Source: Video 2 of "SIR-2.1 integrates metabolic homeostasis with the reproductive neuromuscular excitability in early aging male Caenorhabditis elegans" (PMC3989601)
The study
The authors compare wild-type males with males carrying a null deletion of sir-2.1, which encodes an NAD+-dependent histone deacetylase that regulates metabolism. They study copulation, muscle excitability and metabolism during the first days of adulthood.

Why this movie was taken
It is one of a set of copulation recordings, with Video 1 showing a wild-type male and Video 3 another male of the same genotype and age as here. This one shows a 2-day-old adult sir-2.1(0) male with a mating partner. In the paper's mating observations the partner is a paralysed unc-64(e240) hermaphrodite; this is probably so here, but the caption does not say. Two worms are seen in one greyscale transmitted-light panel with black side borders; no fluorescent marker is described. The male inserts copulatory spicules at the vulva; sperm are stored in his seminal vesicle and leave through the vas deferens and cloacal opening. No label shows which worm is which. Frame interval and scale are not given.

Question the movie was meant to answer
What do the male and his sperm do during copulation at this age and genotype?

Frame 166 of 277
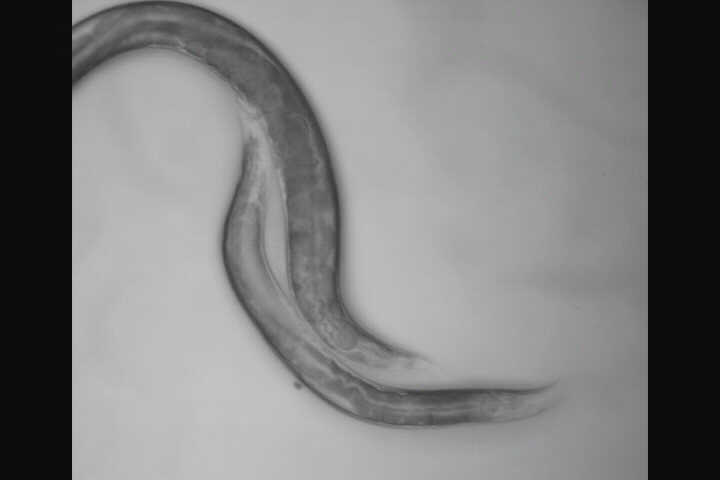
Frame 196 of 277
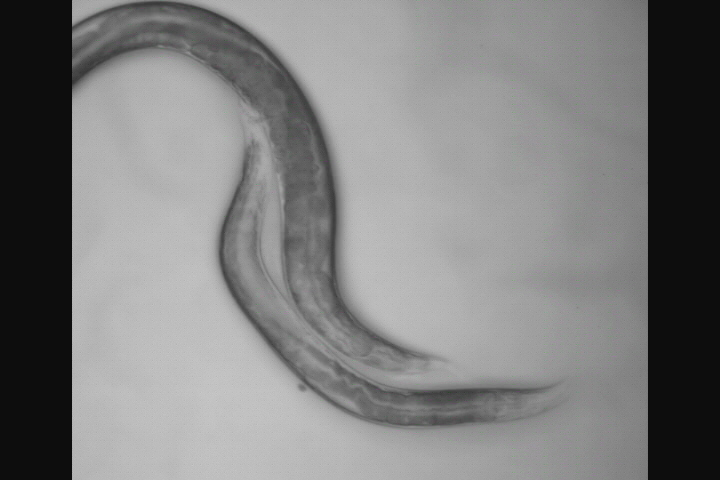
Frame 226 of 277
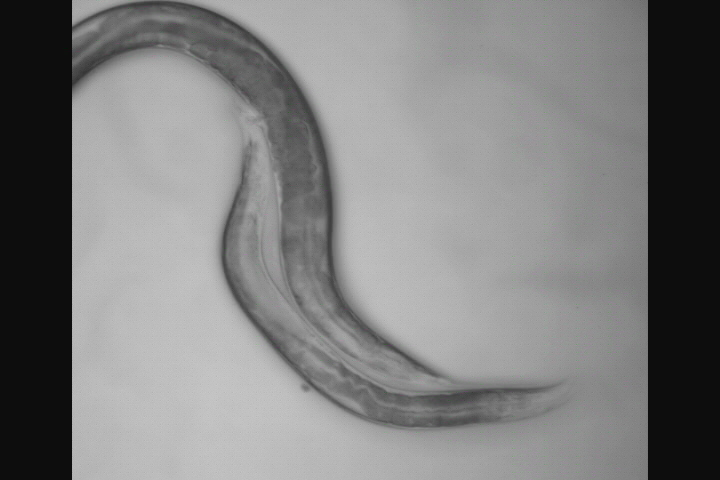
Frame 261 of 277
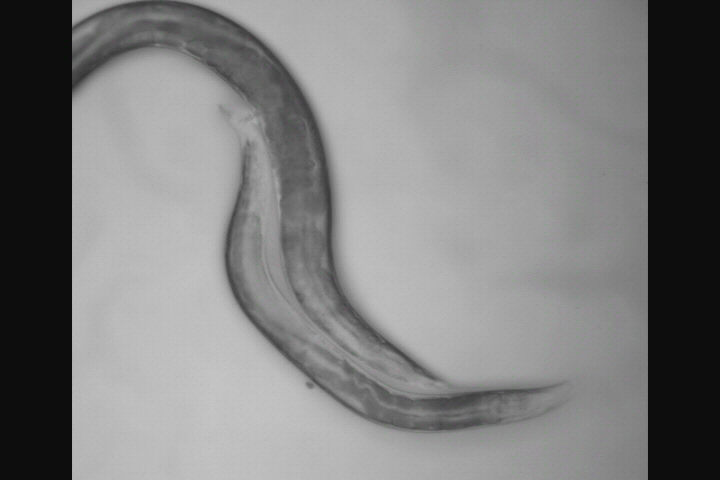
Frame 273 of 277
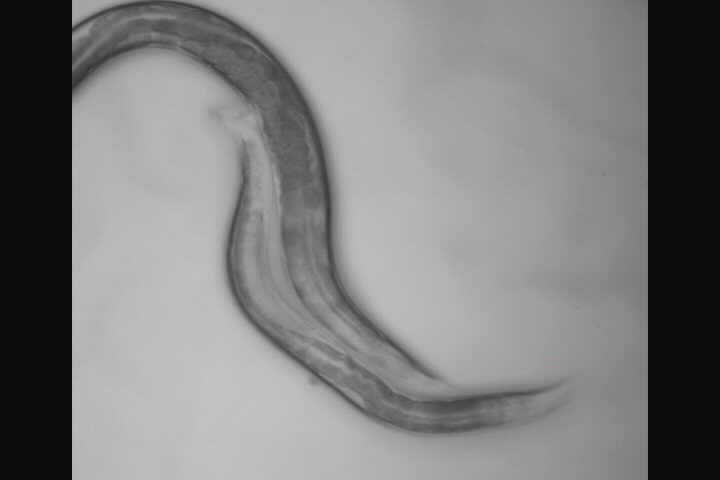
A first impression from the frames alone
Ejaculation starts but the probable sperm column stalls inside the male. Seen: after a long still period the pale gap at the rounded border closes (about 135-150). Grainy material then crosses the border and advances tailward by a little more than one body width. By about frame 250 it creeps to a halt short of the contact, and no lasting pale mass appears in the partner beside his tail. The gut alongside does not flow with it. Established: valve opening and exit through the cloaca are separate steps in C. elegans. Inference: release from the store works while the last step fails. Possible causes are contracted sex muscles around the cloaca squeezing the duct shut, fading drive from the gonad, or incomplete spicule insertion. The tail end of the column is poorly resolved, so a small release could be missed.

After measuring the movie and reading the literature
Mutant male's sperm stops inside his own duct
In this mating mutant worm, material that is probably sperm leaves the storage sac and travels about one body width down the duct, but no transfer into the partner is detected; the authors report this failure and cite this same movie for it.

What could not be tested comes first: the sperm carry no label, the last 30-40 px of the duct show no trackable contrast, the clip ends at frame 277, and no test here addresses the cause.

A male worm must open the valve of his sperm store and then let sperm leave through the cloaca. The first reader proposed that this sir-2.1(0) male does the first and fails at the second. In outline that holds, and it is what the authors say this movie shows.

The pale gap at the end of the store closes at about frames 138-150. One edge then travels down the duct. At 13 heights it fits a line of 0.89 px per frame, with 0.9 px scatter, from frame 171 to 224, covering about one body width. The dorsal body wall instead steps almost all at once at frames 236-241, so drift or focus does not explain the edge. The front is last resolved short of the tail contact. Later texture velocities are at background with mixed sign, so neither the reader's creep to frame 250 nor a strict halt is established.

In the wild-type movie a bright mass appears in the partner at the vulva, 73 px at frame 90 and over 250 px at frame 140. In the mutant movie a first measure gave blobs up to 21 px, and one window grew with time, which spoke against the claim. After registering the tissue, 0 of 4 windows show any blob at 8 frames. Artificial blobs of 20 or more grey levels were found in 6 of 6 trials, but those of 12 or less were essentially missed. A wild-type-like transfer near the contact is therefore excluded; a faint one is not. In Video 3 granules shift tailward with back-and-forth phases and do not reach the cloaca, while the gut stays still. In total, no release is seen in 2 of 2 mutant males, against release in 1 of 1 wild type.

The paper states that sperm remained stuck in the vas deferens, citing Videos 1-3, plots 11% against 68% ejaculating, and draws the blocked duct twice. Its muscle-pinching cause rests on calcium traces from 5 other mutants, one of which released, and muscle expression of sir-2.1 did not rescue mating. The mechanism is thus the authors' inference, unseen here.

Release failure was a named class by 2006 and follows spicule-tip cutting. The tail structure swinging out from about frame 226 leaves lost contact as a rival in this one male. Verdict: real in outline, already in the source paper.

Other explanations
(a) Lost tail or spicule contact: the tail structure swings out from about frame 226, as the front is last seen. PMC1564418 says sperm sometimes collect in the duct when spicules fall out. Against: the body stays apposed to the partner to the end; spicules are not resolved. About 15%; it may follow the failure.
(b) Gubernaculum failure or spicule malposition, reported elsewhere to leave sperm stuck (cited in PMC4103683). Not separable here; about 15%.
(c) Slow or late release after frame 277, or a small one below the detection limit of about 15 grey levels. About 20%. Overlaps the causes above.
(d) Focus or drift artefact: about 3%. The wall steps together at frames 236-241, whereas the duct edge travels over frames 171-224 with 0.9 px scatter.

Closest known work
Nearest: PMC3989601 (opened), the same movie and the same claim. Left over: only the front's speed and position, and the tail-lift timing, in one male; no new biology.
PMC1564418 (opened, passages): failure at 'release' makes sperm collect in the vas deferens; rare in wild type, sometimes when spicules fall out. Same class, no sir-2.1.
PMC4103683 (opened, passages): valve opened in 8/15 spicule-tip-cut males, sperm left the cloaca in 1/15; cites stuck sperm without gubernaculum muscles. Same split, by ablation.
PMC5295609 (opened, passages): defecation circuit in sperm movement; its unc-31 defect is at the earlier valve step.

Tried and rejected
Patch correlation for duct flow was dominated by static tissue and missed even the visible front, so it is not counted. A curved path towards the cloaca was misplaced over the body wall. The texture-velocity fit is weak: still periods also give -0.6 to +1.0, so it only backs the front in the 20-26 px band. The unregistered partner measure gave small blobs from tissue shift and was replaced by the registered one. Registration in Video 1 is poor after frame 90 (r 0.6-0.7), but both versions find the mass. A first loading script failed.

